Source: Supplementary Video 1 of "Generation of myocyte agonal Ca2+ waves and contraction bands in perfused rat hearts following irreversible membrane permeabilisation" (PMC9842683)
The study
The authors perfuse excised hearts of male Wistar rats (Langendorff preparation), treat them with saponin, a chemical that permeabilises the cell membrane of heart muscle cells, and study calcium inside the cells and the cells' morphology.

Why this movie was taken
It is the basic comparison of untreated and saponin-treated heart muscle. The hearts are loaded with the calcium dye fluo4 (shown in blue, brighter when calcium inside the cell is higher). The field is the subepicardial muscle of the left ventricle, filmed with a spinning-disc confocal microscope at 100 frames per second, in Tyrode's solution with 0.3 mM calcium at 30 °C. Left panel: control, no saponin. Right panel: 1 min after the start of perfusion with 0.4% saponin. The playback speed is not stated and there is no clock. Scale bar 100 µm. The lower part of every frame is printed text, not image data.

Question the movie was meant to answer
How does calcium behave over time and space in individual heart muscle cells, and across neighbouring cells, without saponin and 1 min into saponin perfusion?

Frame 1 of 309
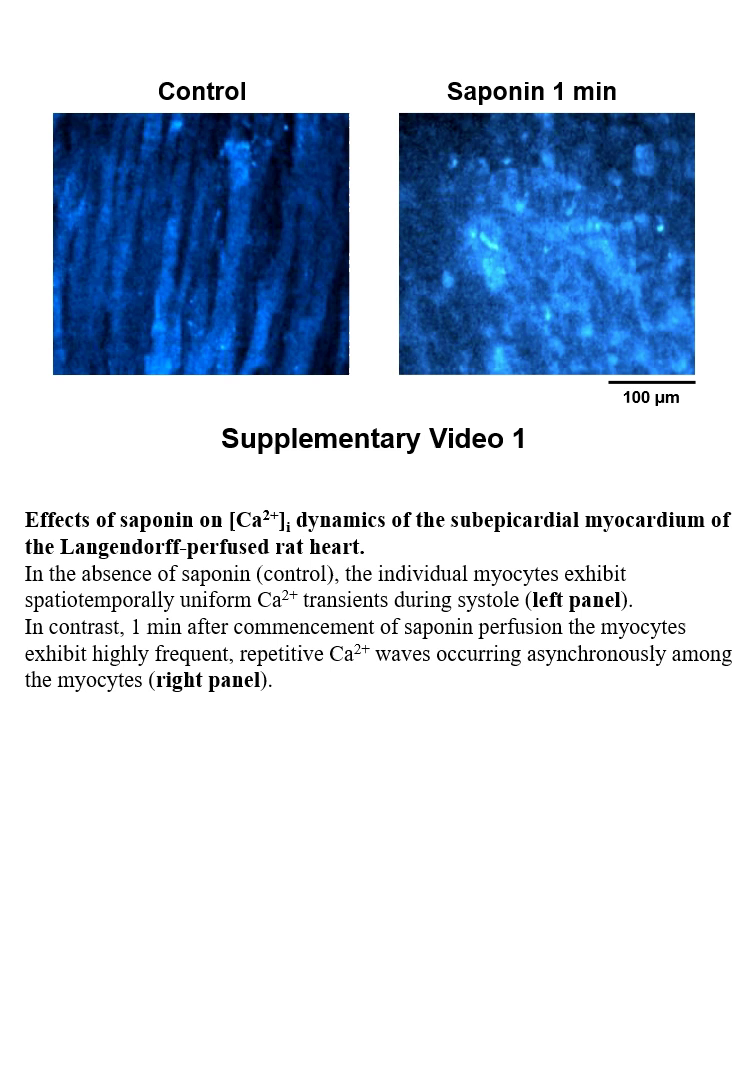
The ventricular myocytes under the epicardium work as an electrically coupled sheet. In healthy heart muscle, each action potential spreads through gap junctions and along T-tubules and opens L-type calcium channels. The entering calcium triggers ryanodine receptors all along the cell to release calcium from the sarcoplasmic reticulum (SR), so the whole cell contracts together. SERCA and sodium-calcium exchange then restore low resting calcium. The experiment asks what happens to this coordination when saponin, which binds membrane cholesterol, makes the sarcolemma leaky and lets external calcium in.

The control myocytes lie as long parallel strands with dark gaps between them, and their fluo4 signal is fairly low and even along each cell. This fits diastole, though one frame cannot establish the phase. Steady differences between neighbours could reflect dye loading or depth rather than calcium.

In the saponin-treated heart, fluo4 is patchy, with small bright spots and short bands on a hazy background, and the cell outlines are hard to follow. Calcium is probably already raised locally in some cells, as expected if an overloaded SR releases it regionally. Trapped dye or damaged cells could also look bright, so only movement of these patches would identify them as waves.

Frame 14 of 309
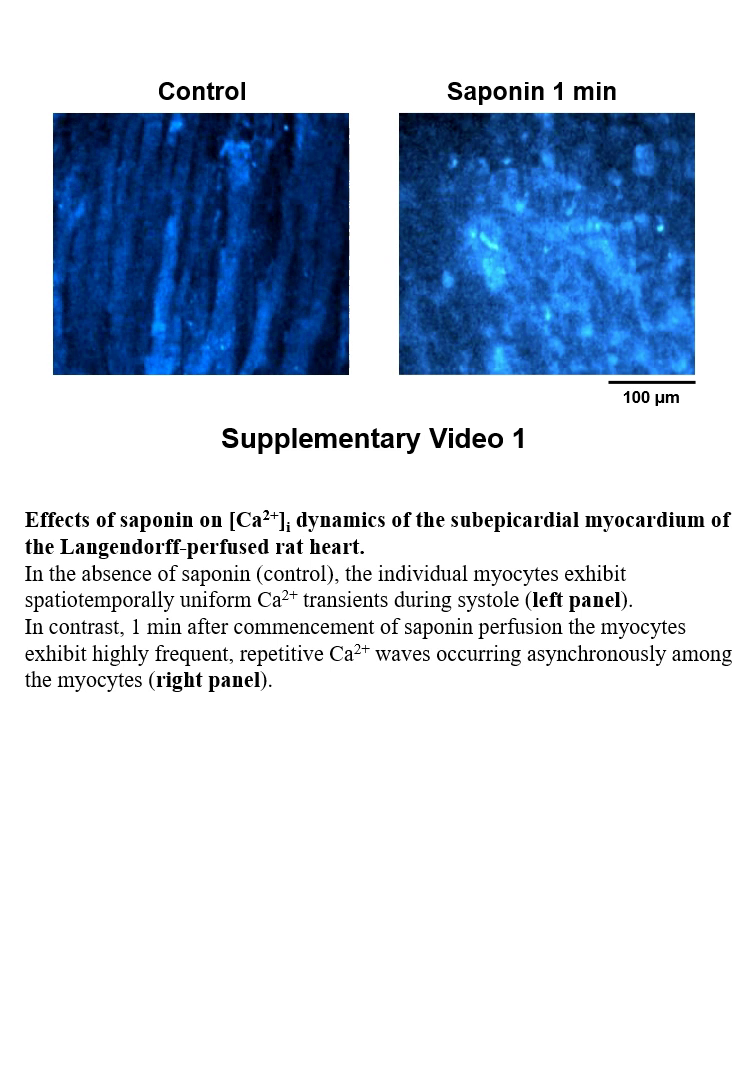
The control myocytes are probably finishing the recovery from a calcium transient. Their fluo4 signal falls modestly across neighbouring strands, with no bright front crossing a cell, so calcium is dropping along whole cells together. In rat ventricle, SERCA does most of this by pumping calcium back into the SR, while sodium-calcium exchange exports most of the rest. Frame 1 was therefore probably late in the decay rather than fully resting diastole, as I first suggested. Bleaching or a slight focus shift could also dim the field, and a new synchronous rise would favour a transient. A few strands and spots stay brighter than their neighbours throughout, which fits uneven dye loading or depth.

In the saponin-treated heart, the bright patches neither move nor fade, and even the fine grain looks unchanged. This panel may be held still here, so it cannot yet tell us whether the patches are waves or lasting calcium overload.

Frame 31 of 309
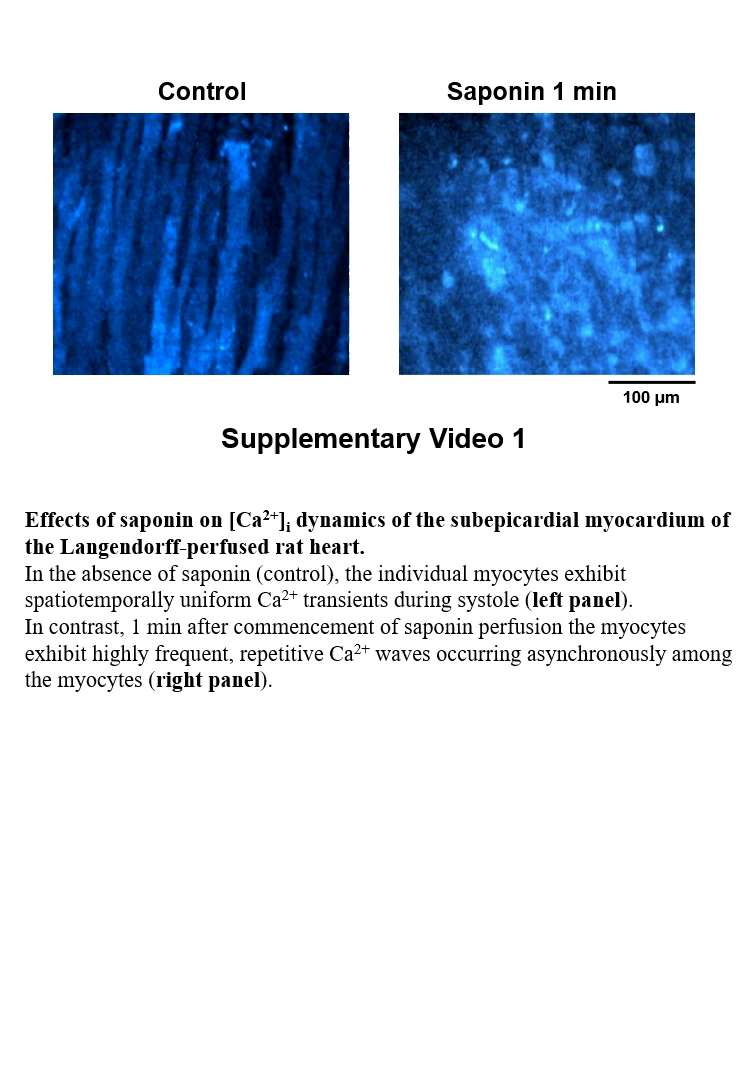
The control myocytes fire one coordinated calcium transient. Between frames 14 and 15, a single frame step, fluo4 rises along the full length of nearly all strands together, with no front visible. It then falls more slowly, losing half its rise about 6 frames after onset and declining gradually afterwards, and by frame 31 is near its earlier low level. This supports the earlier reading of frames 1 to 14 as a decay; bleaching cannot explain a rise.

Such uniformity is expected when a propagated action potential triggers SR release almost simultaneously throughout each cell. Release through ryanodine receptors is fast and soon shuts off, whereas removal by SERCA and sodium-calcium exchange takes longer, hence the asymmetry. Small bright spots between strands are lost near the peak and return during decay, mainly because the cells around them become much brighter. The cells shift sideways by less than about 1 µm, so contraction in this plane is small, though a slight focus change remains possible. Cells that peak brightest were mostly bright beforehand, so dye loading may contribute.

The saponin-treated panel remains unchanged, even in its grain, so it is a held image and says nothing yet about waves.

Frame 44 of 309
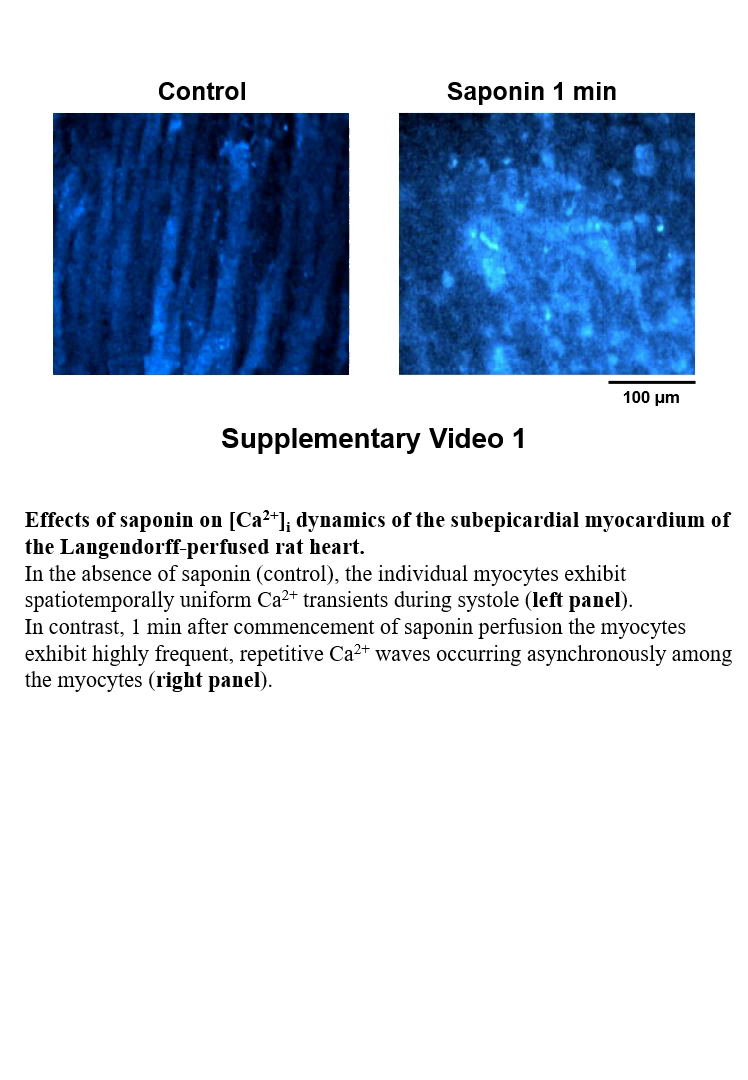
The control myocytes are in the late, slow tail of calcium removal and are settling into diastole. Their fluo4 signal dims a little further across most strands together, far less steeply than just after the peak, and no front or local flash crosses any cell. Such slowing is expected because SERCA and sodium-calcium exchange work more slowly as free calcium falls toward rest. The quiet also suggests that SR release stays well controlled between beats, although brief sparks could escape detection at this scale.

A row of small bright spots beside the central bright strand becomes clearer as the cells dim, because the cytosol around the spots is darker; the strands themselves hardly move. The strands that stay brighter are the same ones as before, in keeping with uneven dye loading or depth.

The saponin-treated panel is still unchanged, so it adds no evidence about waves.

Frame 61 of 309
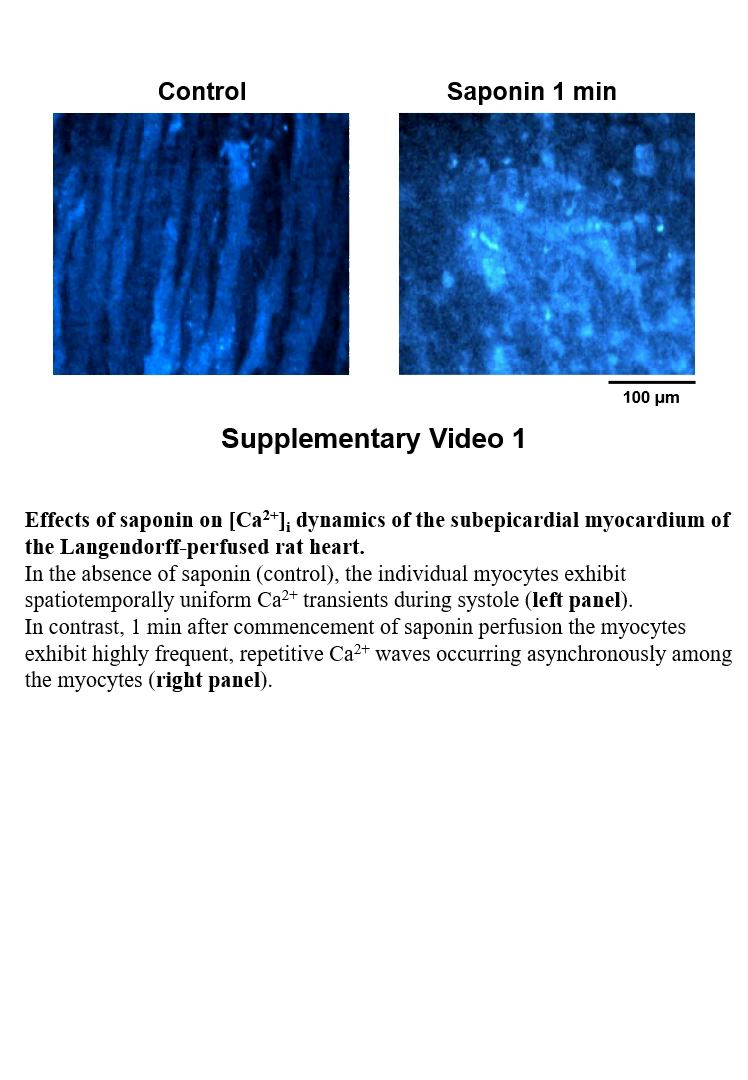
The control myocytes fire a second coordinated calcium transient and are again partway through clearing it. Fluo4 jumps along the full length of nearly all strands between frames 44 and 45, falls steeply by frame 53, then declines slowly. At frame 61 the cells are still brighter than at frame 44, so removal is incomplete.

This rise comes about 30 frames after the last, which points to a regular beat. If each movie frame is one camera frame, that is roughly 0.3 s, or 200 beats per minute, plausible for an isolated rat heart. A repeat across neighbouring cells supports a propagated action potential triggering SR release, rather than chance spontaneous release. SERCA has evidently lowered calcium and probably refilled the SR enough between beats. The small spots between strands are again swamped at the peak and stand out as the cells dim, while the strands shift by no more than about 1 µm, so contraction in this plane is slight.

The saponin-treated panel remains static, so its waves still cannot be assessed.

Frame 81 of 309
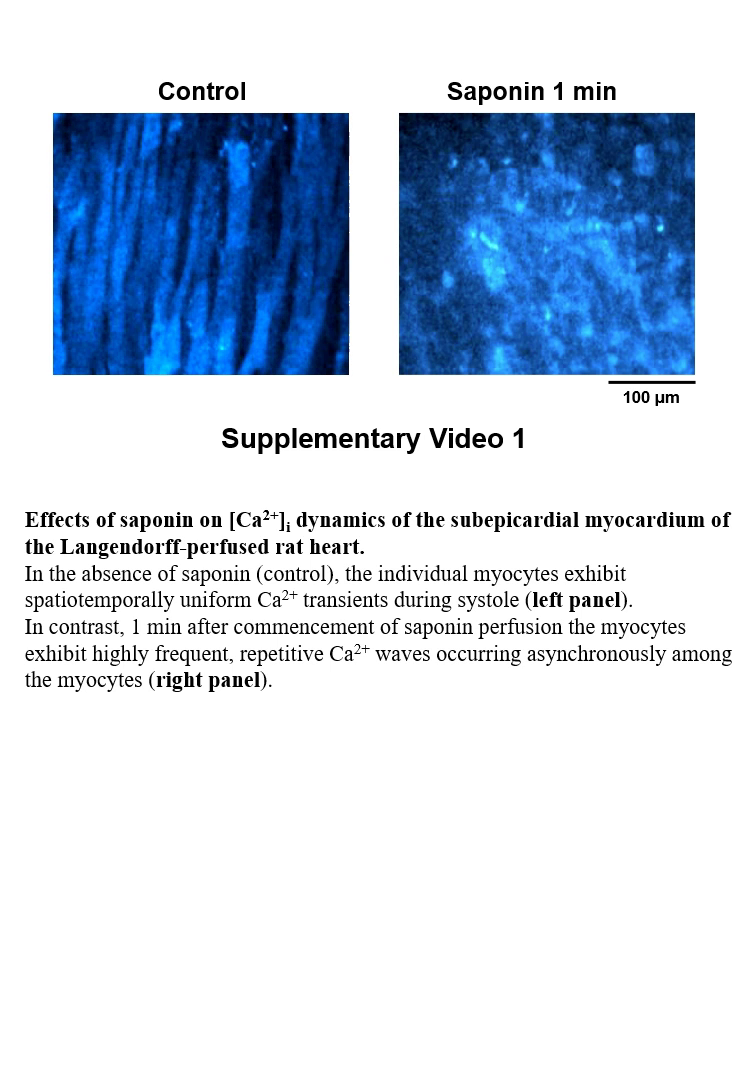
The control myocytes finish clearing the second transient and then fire a third, which frame 81 catches early in its decline. Fluo4 dims slowly along whole strands until frame 74, jumps in nearly all of them at frame 76, and has already fallen steeply by frame 81. The three rises are about 30 frames apart, so regular electrical excitation of the coupled sheet is now better supported than chance SR release.

Before the rise, no local flash or travelling front appears. This suggests that ryanodine receptors stay mostly closed during diastole and that the SR is not overloaded, although small sparks could be missed. Some strands that were dim in diastole brighten strongly: resting brightness predicts how bright a cell looks at the peak, but hardly how much it rises. That fits resting differences set mainly by dye loading or depth, with the size of release set separately.

The saponin-treated panel is still static, so it offers no test of waves yet.

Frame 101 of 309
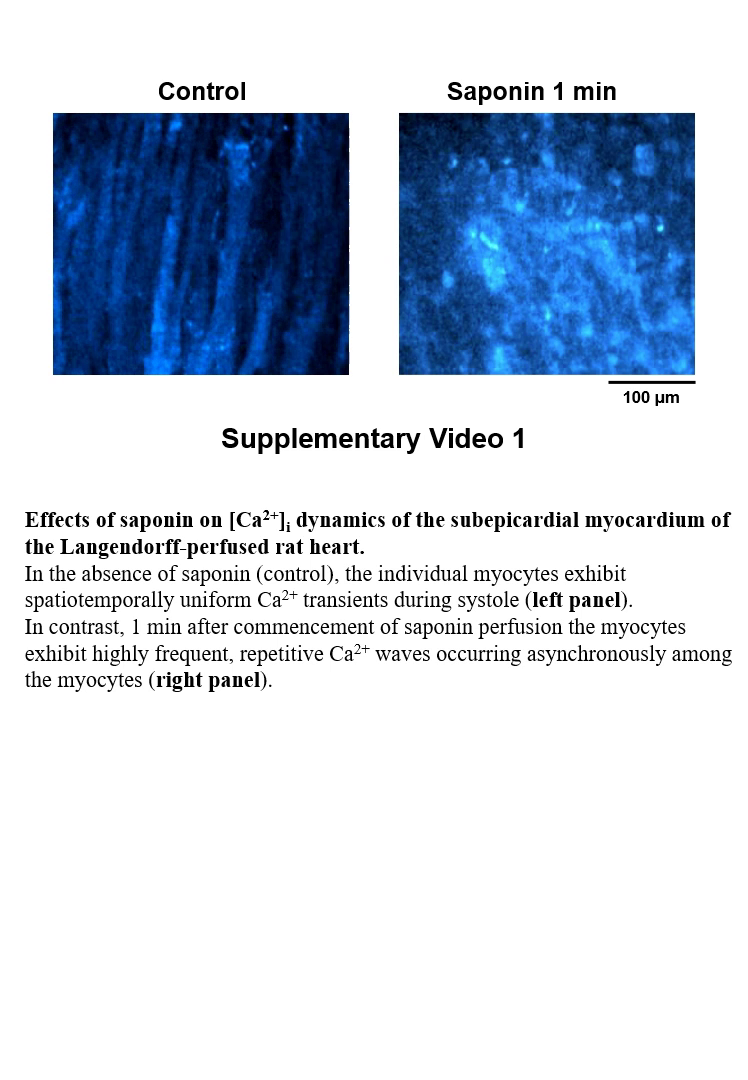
The control myocytes clear their third calcium transient and return to diastole. Fluo4 falls along whole strands together, faster up to about frame 88 and then slowly, until by frame 101 most cells are about as dim as before the beat. No strand lags conspicuously or flares again on the way down, so neighbouring cells seem to remove calcium at broadly similar rates, and release does not visibly restart while the SR is refilling. Known brakes on early re-release include ryanodine receptor refractoriness and the partly emptied SR.

Returning to a similar low level after each beat suggests that SERCA and sodium-calcium exchange together remove about as much calcium as enters the cytosol, with no obvious build-up. Fluo4 intensity is uncalibrated, so small drifts could be missed.

The saponin-treated panel is unchanged, so the waves described in its caption cannot yet be verified.

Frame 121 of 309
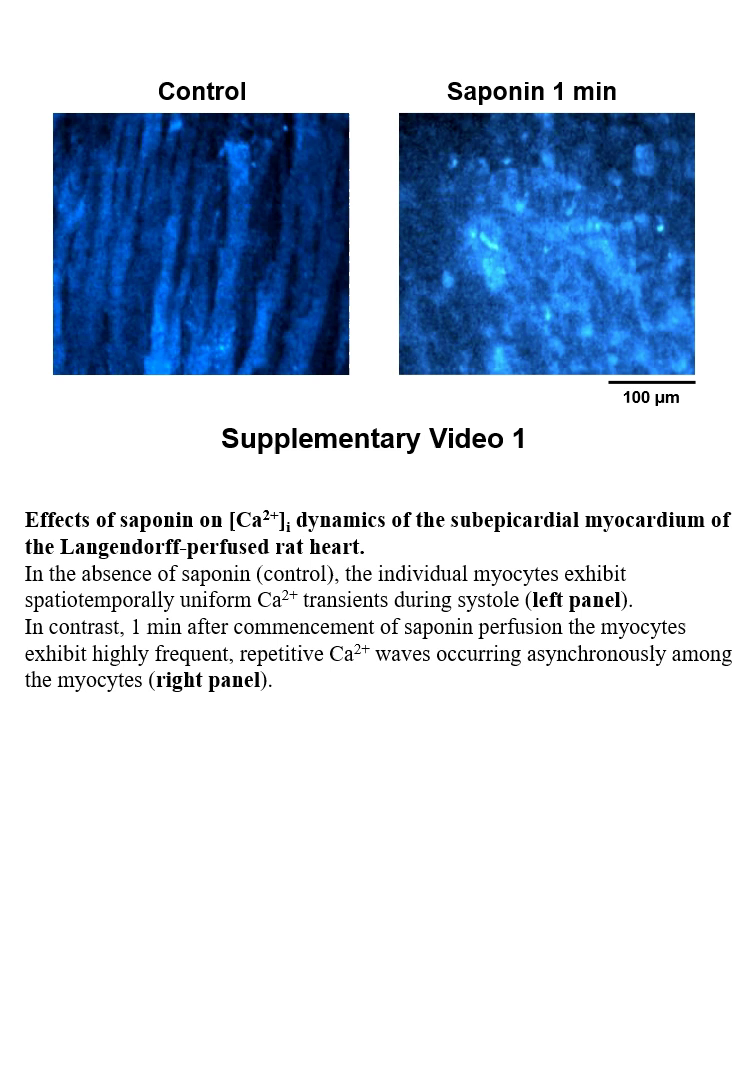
The control myocytes fire a fourth calcium transient and are well into clearing it. Fluo4 rises along nearly all strands between frames 104 and 108, drops sharply by 111, then declines slowly, and at frame 121 the cells remain brighter than before the beat. The spacing is again about 30 frames, with no skipped beat.

The speed of the rise helps to identify its cause. Self-propagating calcium waves in rat myocytes typically travel at roughly 100 µm/s, so in the few hundredths of a second between these samples (if each movie frame is one camera frame) a wave would advance only a few micrometres. Here cells brighten across a field more than 300 µm wide. Only electrical spread, at tens of centimetres per second, plausibly triggers SR release that fast, and it would cross this field within one camera frame, which explains why no front is seen.

The saponin-treated panel is still unchanged and cannot yet provide the comparison.

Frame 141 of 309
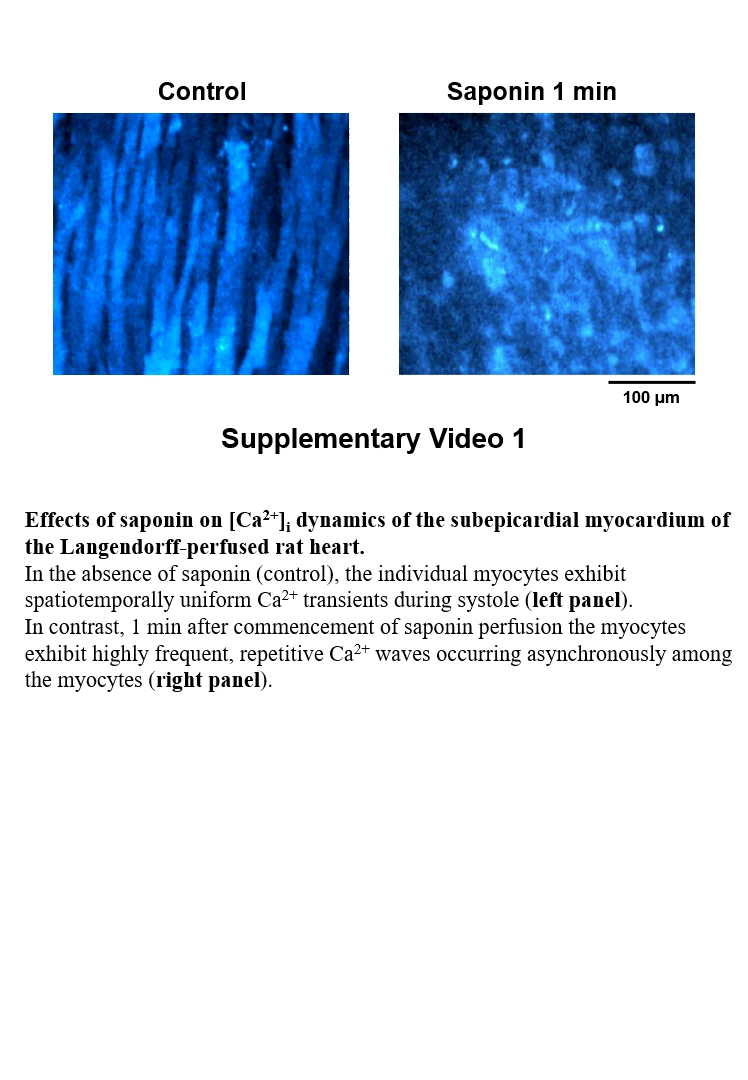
The control myocytes finish clearing the fourth transient and fire a fifth. Fluo4 dims slowly along whole strands until frame 134, jumps in nearly all of them by 138, and is already falling at 141. The interval is again about 30 frames.

Across five beats, no strand visibly drops out or alternates between strong and weak transients. Such alternans is known to appear when SR refilling or ryanodine receptor recovery cannot keep pace with the rate, so both are probably adequate here. Peaks are sampled at slightly different phases, however, so mild alternation could be missed. The responses are also clear in only 0.3 mM external calcium, well below physiological levels, which should reduce calcium entry per beat. SR release probably amplifies that smaller trigger enough to activate whole cells.

The saponin-treated panel remains unchanged, so it still shows neither waves nor their absence.

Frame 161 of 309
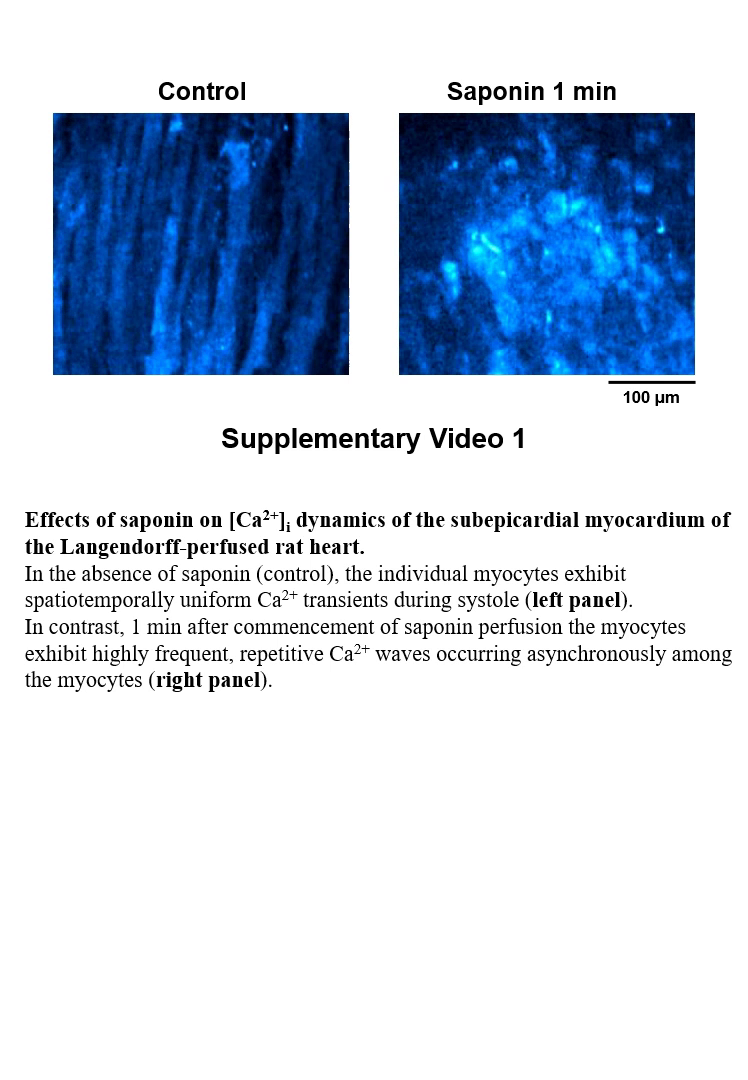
The saponin-treated myocytes now show live calcium waves, and they do not act together. The panel starts playing at frame 153, from the same view that had been held until then. The block-shaped patch in a cell near the tissue edge (the edge cell) is a wave already under way: it hollows out and splits by frame 156, and its lower half moves on along the cell while its origin dims. A cell beside the far flank of the bright central region lights up at one spot by frame 155, and the bright zone then lengthens in both directions along the cell to frame 161. Cells along the upper border follow at about frames 159 to 161. Fronts travelling out from one point are expected when released calcium opens neighbouring ryanodine receptors in turn, and separate starting times rule out one shared action potential. Probably calcium leaking through the permeabilised sarcolemma overloads each SR until it releases spontaneously.

The control myocytes clear their fifth transient by about frame 151 and stay quiet. Their recording returns to its first frame at about frame 157, so the next beats on that side repeat earlier ones.

